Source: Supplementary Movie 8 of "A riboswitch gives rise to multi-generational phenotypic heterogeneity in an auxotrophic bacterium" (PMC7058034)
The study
The authors ask how Lactococcus lactis, a bacterium that cannot make methionine, regulates its high-affinity methionine transporter (met operon) as external methionine varies, using fluorescent reporter strains and time-lapse microscopy.

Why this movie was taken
It belongs to the tests of the transcription factor CmhR, a predicted regulator of the met promoter whose relatives use homocysteine as a cofactor. Wild-type L. lactis Pmet-gfp cells carry GFP under the met promoter; green brightness reports met promoter expression. Washed cells grow on a thin agarose layer of chemically defined medium at 30 °C with 0.27 mM L-homocysteine. The movie list gives 1 mM methionine, but the figure legend citing this movie says 0.025 mM, so the methionine level is not certain. Single panel, apparently green fluorescence overlaid on a transmitted-light image (60x or 100x objective). The methods give one image every 10 min for 20 h, but the file's frame count does not clearly match this; no clock or scale bar is known.

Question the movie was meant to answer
How does met promoter expression in individual cells and their descendants behave over time when homocysteine is supplied?

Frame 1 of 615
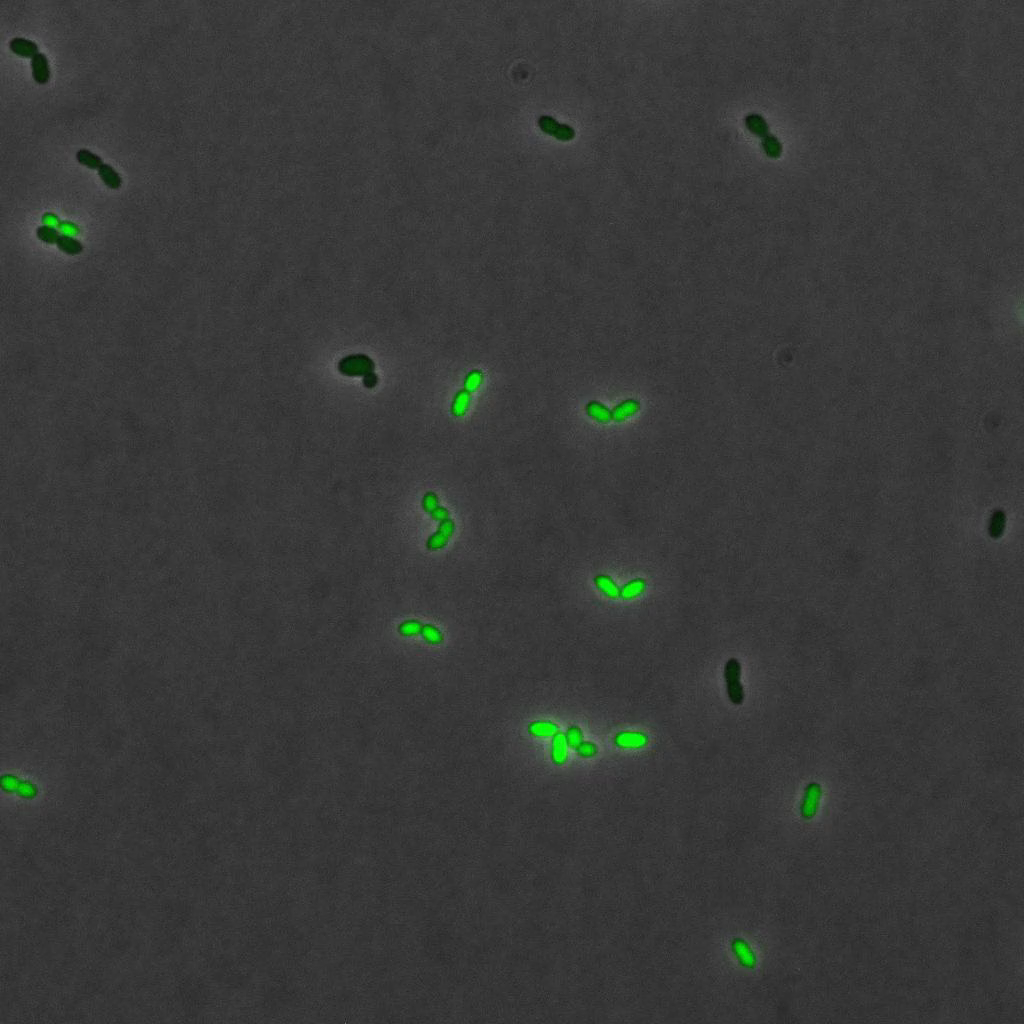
Each of these ovoid *Lactococcus lactis* cells must import methionine, because it cannot make its own. The met operon encodes a high-affinity transporter for this, useful when methionine is scarce and costly to build when it is plentiful. The predicted regulator CmhR belongs to a family whose relatives bind homocysteine, a methionine precursor, as a cofactor. If CmhR activates Pmet this way, added homocysteine should push cells toward expression. Scarce methionine could also raise expression by other routes, such as control of the operon's leader RNA, and the methionine level here is uncertain.

The population is already split at the start: many cells carry abundant GFP, others almost none. The bright cells vary among themselves, but the dark ones stand clearly apart. Most joined sister cells match, as expected when a dividing mother shares her cytoplasm, and one bright pair lies against a dark pair, so a local difference in nutrients is an unlikely cause. GFP is usually stable, so this brightness probably records expression before the cells were washed and plated rather than a response to homocysteine. Constricted cells and pairs suggest division was under way. The test is whether dark lineages switch on, and whether bright ones keep making GFP or dilute it through growth.

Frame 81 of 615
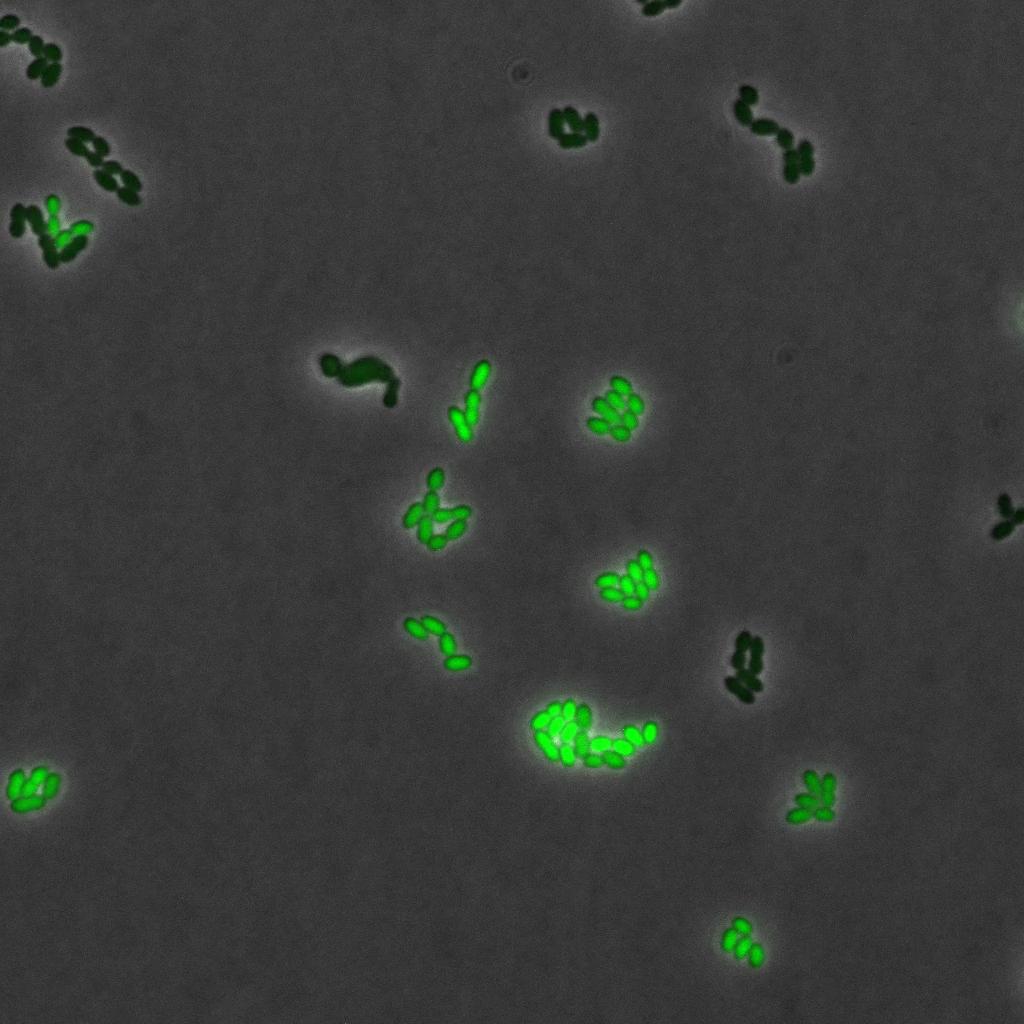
Both expression states are passing from mother to daughter: through one to two rounds of division in most microcolonies, no dark lineage has switched on and no bright one has gone dark. The clearest case is the mixed cluster, where bright descendants touch dark ones yet stay distinct, strengthening the view that each cell's internal state, rather than local nutrients, sets Pmet. Intermediate levels also carry over, since the dimmer pair in the brightest cluster has left dimmer progeny.

The bright lineages are still making GFP. Colony area has grown two- to threefold, so growth alone would have cut GFP concentration to a half or a third, yet most bright colonies lose only about 10–25%. Nearly all of that loss comes before about frame 61; the signal then levels off, and in several colonies it begins to recover. Display saturation hides some loss in the brightest colony. Isolated dark lineages carry a faint signal that also dips, which may be slight basal expression or autofluorescence, but they stay far below the weakest bright colony. Homocysteine has therefore not yet turned on dark cells. A slow-switching regulatory state or a genetic difference could explain this.

Dark cells multiply about as well as bright ones, so silence is not arrest. The exception is a swollen dark cell that elongates irregularly, suggesting faulty division.

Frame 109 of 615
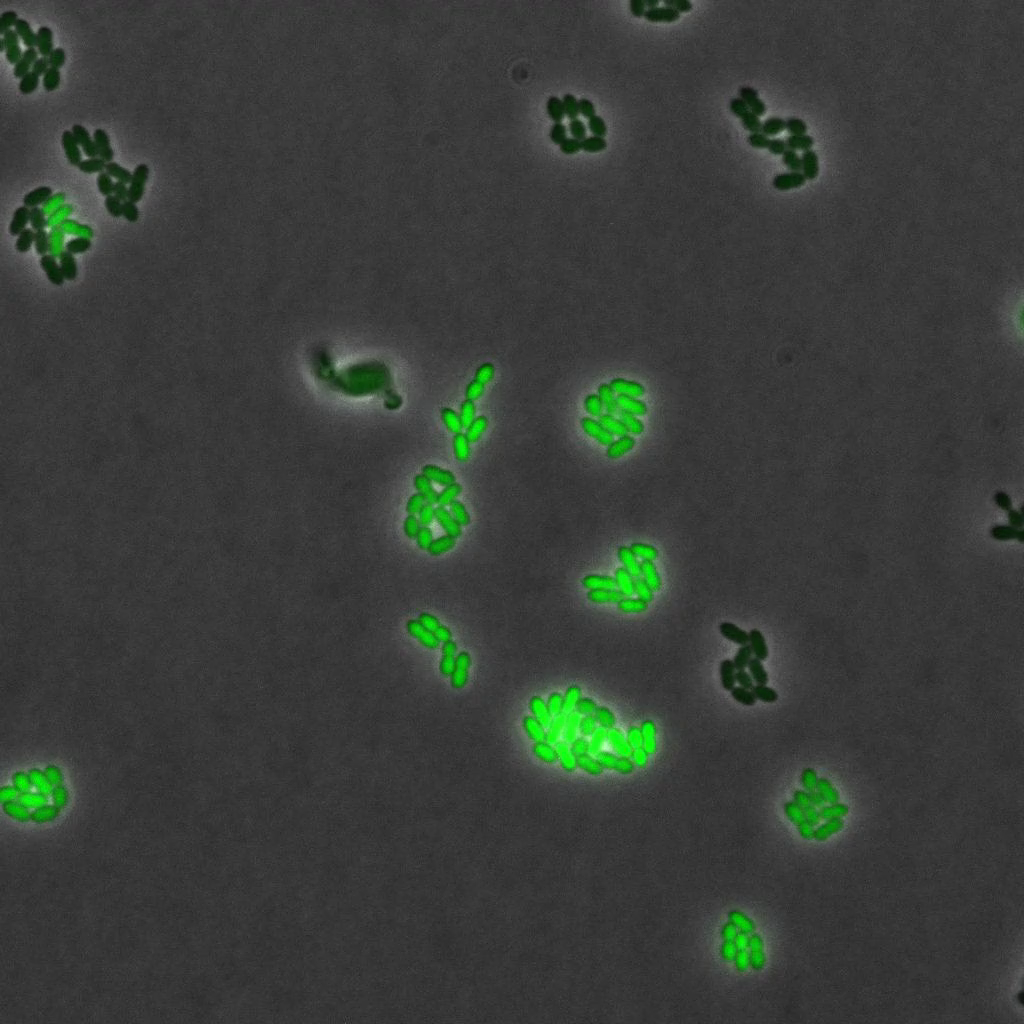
The bright lineages are still making GFP, so their *met* promoter is probably active now rather than only before plating. Microcolonies have grown about 1.3- to 1.5-fold in area, roughly half a doubling. Dilution alone should have dimmed them by about a quarter to a third, yet they hold or gain up to about 12%, with the clearest rises in the dimmer colonies where display saturation matters less.

Dark lineages keep dividing without switching on. Their faint signal creeps up too, but it remains several-fold below the weakest bright colony. In the mixed cluster, bright and dark descendants pack more tightly but do not converge, and the dimmer family in the brightest colony stays dimmer among its neighbours. Each lineage therefore seems to maintain its own expression level, whether epigenetically or genetically, and homocysteine has not overridden silence so far.

Several chains fold into compact patches as elongating sisters push past one another. The malformed dark cell swells further and partly leaves focus; its slightly stronger signal probably reflects a thicker body or autofluorescence rather than promoter activation.

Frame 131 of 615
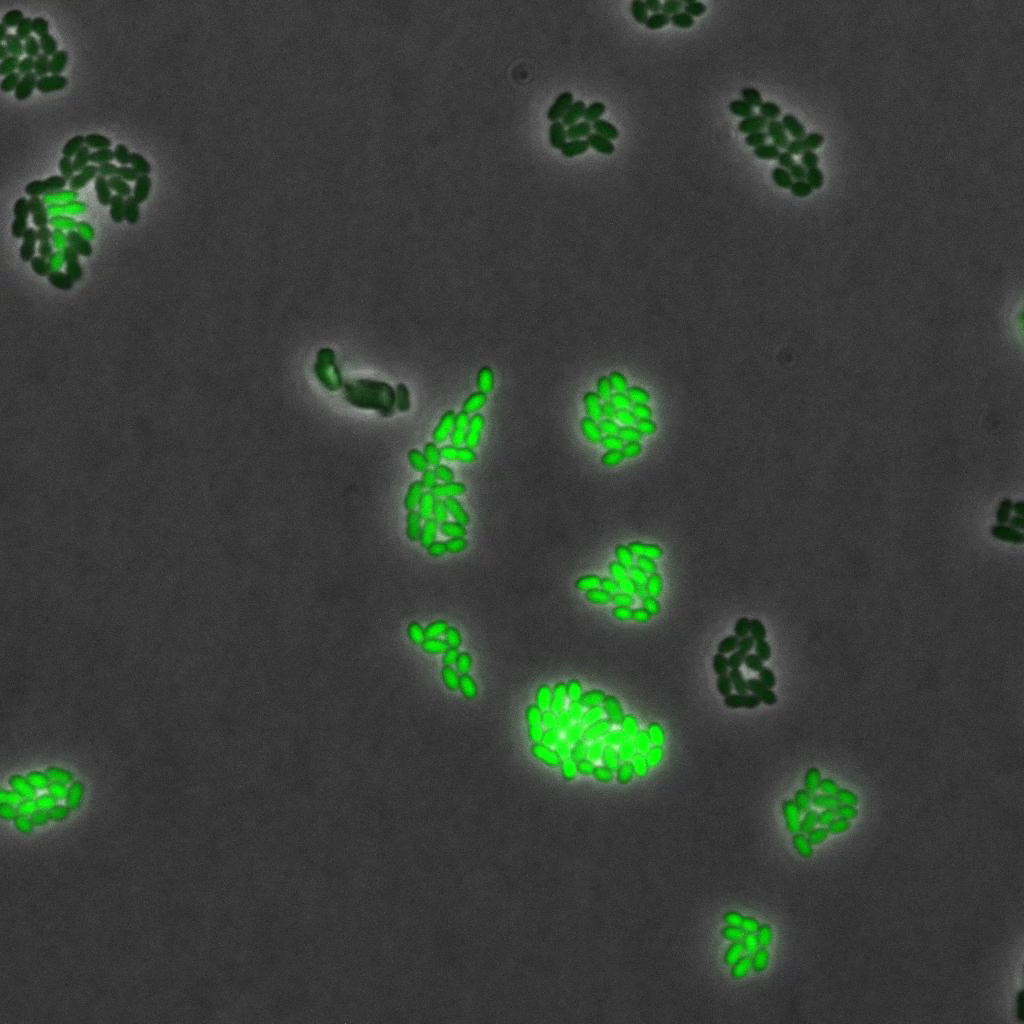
Bright lineages are holding or slightly raising their GFP level while they grow, so *met* promoter activity still appears to match or exceed dilution. Colonies gain roughly a third in area while GFP holds or rises by up to about 8%, most clearly in the dimmer bright microcolonies, where saturation hides less. The faint signal of isolated dark lineages rises by a similar or larger fraction, so part of the rise may come from something shared by both states, such as falling methionine or a change in cell physiology. Many elongated cells have completed septation into shorter daughters, so cell number rises faster than colony area.

Growth has pushed two bright families of different intensity into contact. The initially dimmer family brightens but remains somewhat dimmer than its neighbour, consistent with inherited expression levels. In the brightest colony the contrast between families has narrowed, but saturation prevents deciding whether the dimmer one caught up. A dark microcolony now meets the mixed cluster and stays dark, and no dark lineage has clearly switched on despite homocysteine.

The malformed dark cell returns to focus as separate, unequal bodies, suggesting partial, misplaced division. Its central body fades, while the lobe at its far end grows brighter, so thickness or focus explains only part of its signal, and weak expression in that lobe cannot be excluded.

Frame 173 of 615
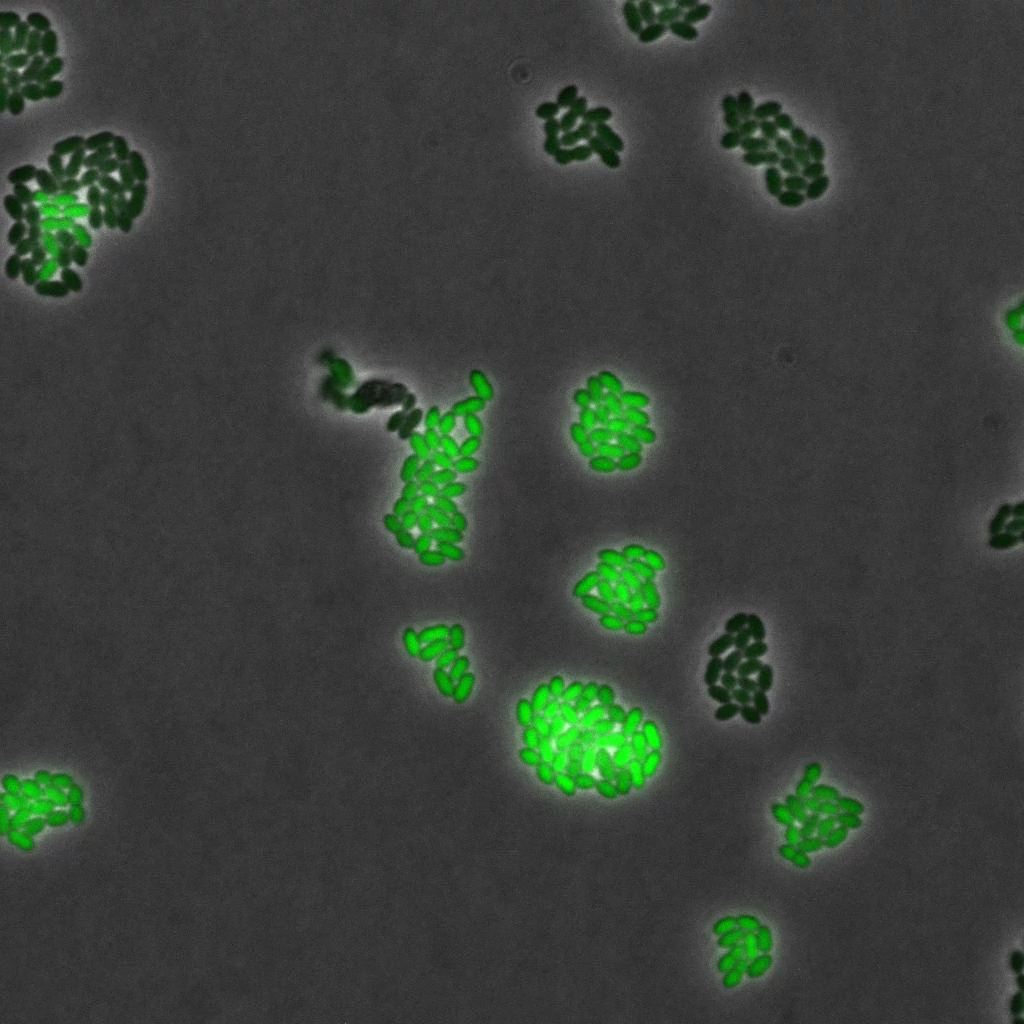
The microcolonies stop growing and, as they do, the bright lineages start to lose GFP. Colonies add about a quarter in area, nearly all of it before frame 161, by elongating and filling gaps. GFP holds until about frame 147, slips as growth slows, then drops by roughly 11–18% between frames 161 and 173 while colony area rises by only a few per cent. Dilution can therefore explain only a small part of the dimming. *met* promoter output has probably fallen as the cells run out of nutrients or energy, but stable GFP would not vanish just because synthesis stopped; acid quenching in fermenting *Lactococcus*, or photobleaching no longer offset by synthesis, must probably contribute. Isolated dark lineages lose their faint signal by a similar fraction, which also points to a shared physical or physiological cause rather than repression of Pmet alone.

This fading does not erase inherited states. The dark microcolony now packs broadly against the mixed cluster without either type converting, and no normal dark lineage has lit up.

The malformed cell's central body turns rough and collapsed, perhaps degenerating, while one end has yielded small ovoid cells that stay dark beside bright neighbours. Its opposite end keeps some signal, but defocus and thickness leave activation unproven.

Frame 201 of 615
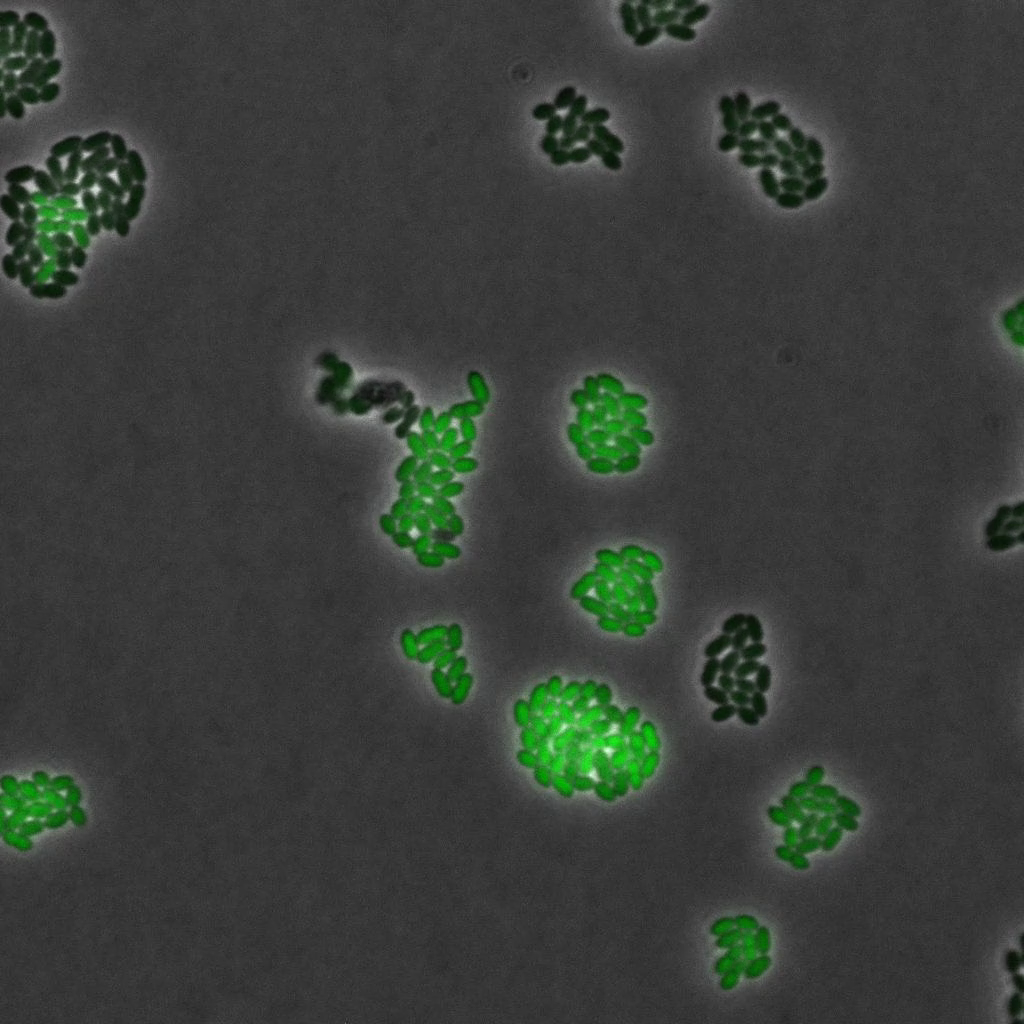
The microcolonies have stopped growing, yet every lineage keeps losing signal at almost the same rate. Cell arrangements and colony outlines barely change, so dilution cannot explain it. Bright colonies of different size and intensity all lose about 30–35%, and the faint signal of isolated dark cells falls by the same proportion. Such a uniform loss fits quenching as fermenting *Lactococcus* acidifies its surroundings and cytoplasm, since GFP dims at low pH (PMC12535197), or photobleaching with little new GFP made. Arrest may reflect nutrient depletion or acid stress, so the dimming alone cannot show that CmhR has shut Pmet.

One cell near the far end of the two-family colony behaves differently: between one acquired image and the next, near frame 180, it loses its GFP and remains as a pale grey body while its neighbours stay bright. Repression cannot remove stable GFP that fast, so this cell probably lysed or leaked. Otherwise both states persist, and no dark lineage switches on. The malformed cell's far end fades again, arguing against activation there.

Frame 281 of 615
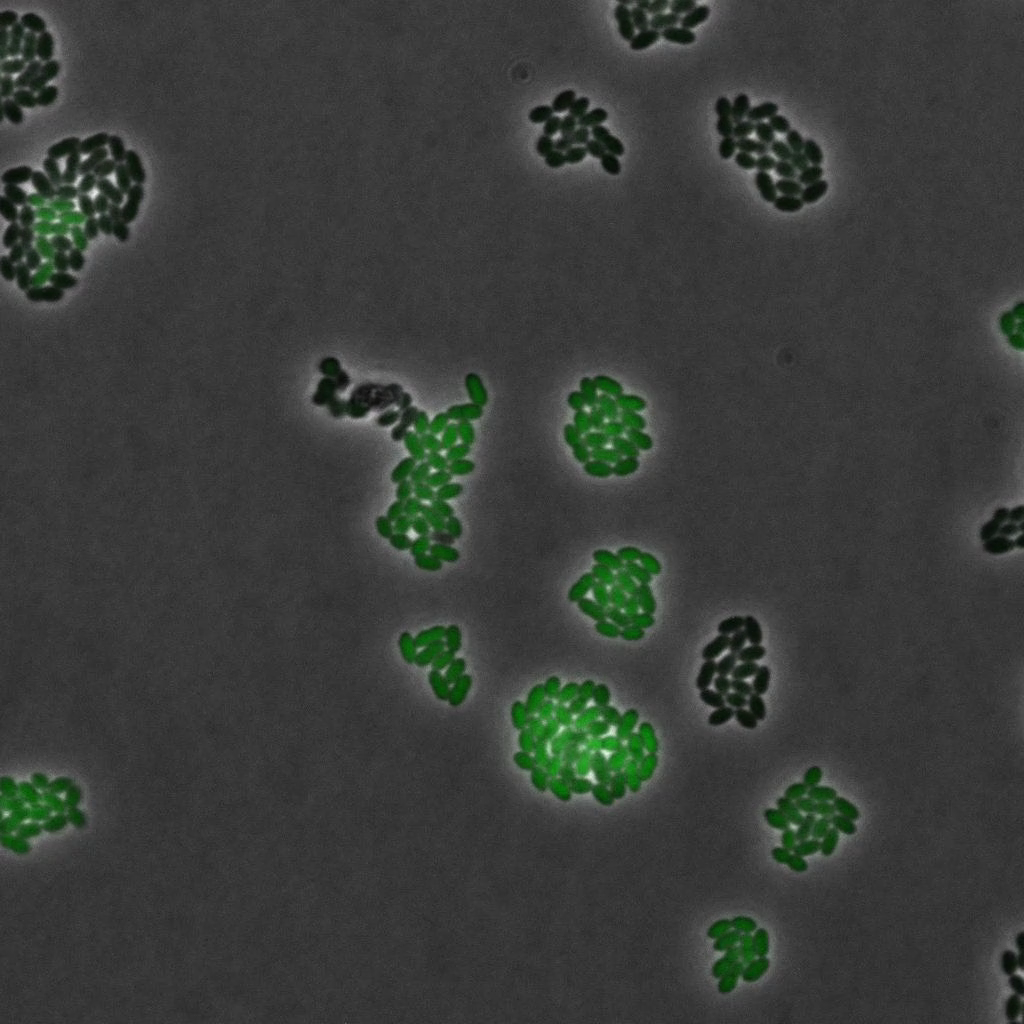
The cells have stopped growing and are making too little GFP to replace what is lost. Nearly every cell keeps its position and outline, yet all the bright microcolonies dim gradually, by somewhat more than a third. The fall is smooth and proportional across colonies, and their brightness ranking survives. Dilution is therefore excluded as the main cause. The loss also slows markedly: roughly a quarter goes in the first half of the interval and about 15% of the remainder in the second. Steady bleaching of an unreplenished pool would remove a constant fraction per image, so a process that is levelling off, probably acid quenching as the cytoplasm settles at a lower pH, fits better, with some bleaching beneath it. Synthesis is probably weak because starved or acid-stressed cells lack the energy to make protein. Repression of Pmet by CmhR could add to this but cannot be separated from a general shutdown.

The two states remain distinct, including in the mixed cluster. That is now weaker evidence for active maintenance: a stalled cell may be unable to switch on, and a bright one may carry only old GFP. The informative test of homocysteine was during growth, when dark lineages stayed off.

The cell that lost its GFP remains an empty grey body, and no other bright cell visibly follows, so arrest has not brought widespread lysis. The malformed cell's far end resolves into small, dark ovoid bodies, further weakening the case for activation there.

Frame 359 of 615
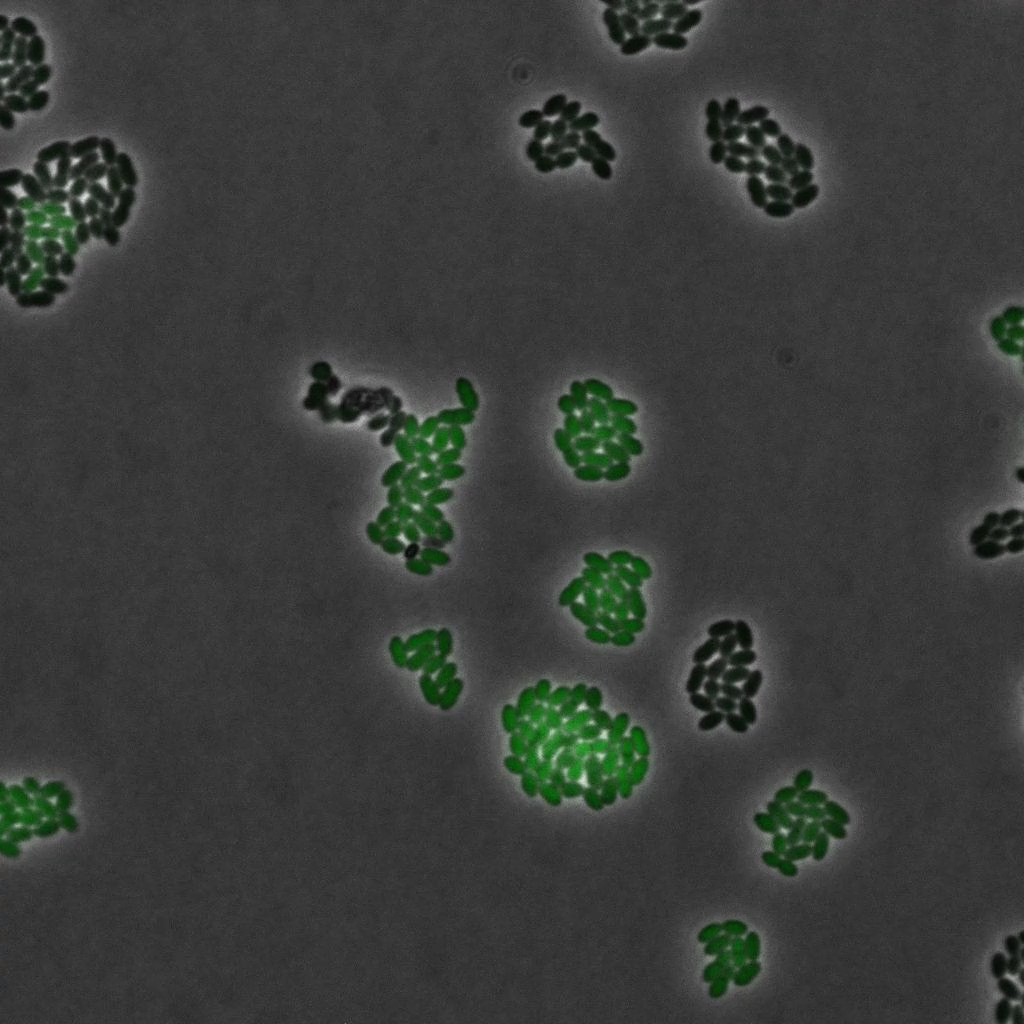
The cells remain arrested and their remaining GFP keeps fading, with no sign of renewed *met* promoter activity. Colony outlines and cell positions hold while every bright microcolony loses a further 16–20%. The loss is smooth and keeps the brightness ranking, as expected if an old GFP pool is bleaching or being quenched with little replacement. Dark lineages stay dark, including those touching bright cells, but arrested cells say little about whether homocysteine can activate Pmet.

One bright cell at the end of the two-family colony appears to die early in the interval. It is intact and bright in one acquired image, and in the next, near frame 286, a smaller, dark, dense body without visible GFP occupies exactly its place between the same neighbours; it then persists unchanged. The match in position makes this the same cell, shrunk and condensed after its membrane failed, rather than debris drifting from the ghost nearby. It looks different from that earlier pale body, so the two cells probably died in different ways. Arrest or acid stress may be responsible. Neighbouring cells keep their GFP, so death remains isolated.

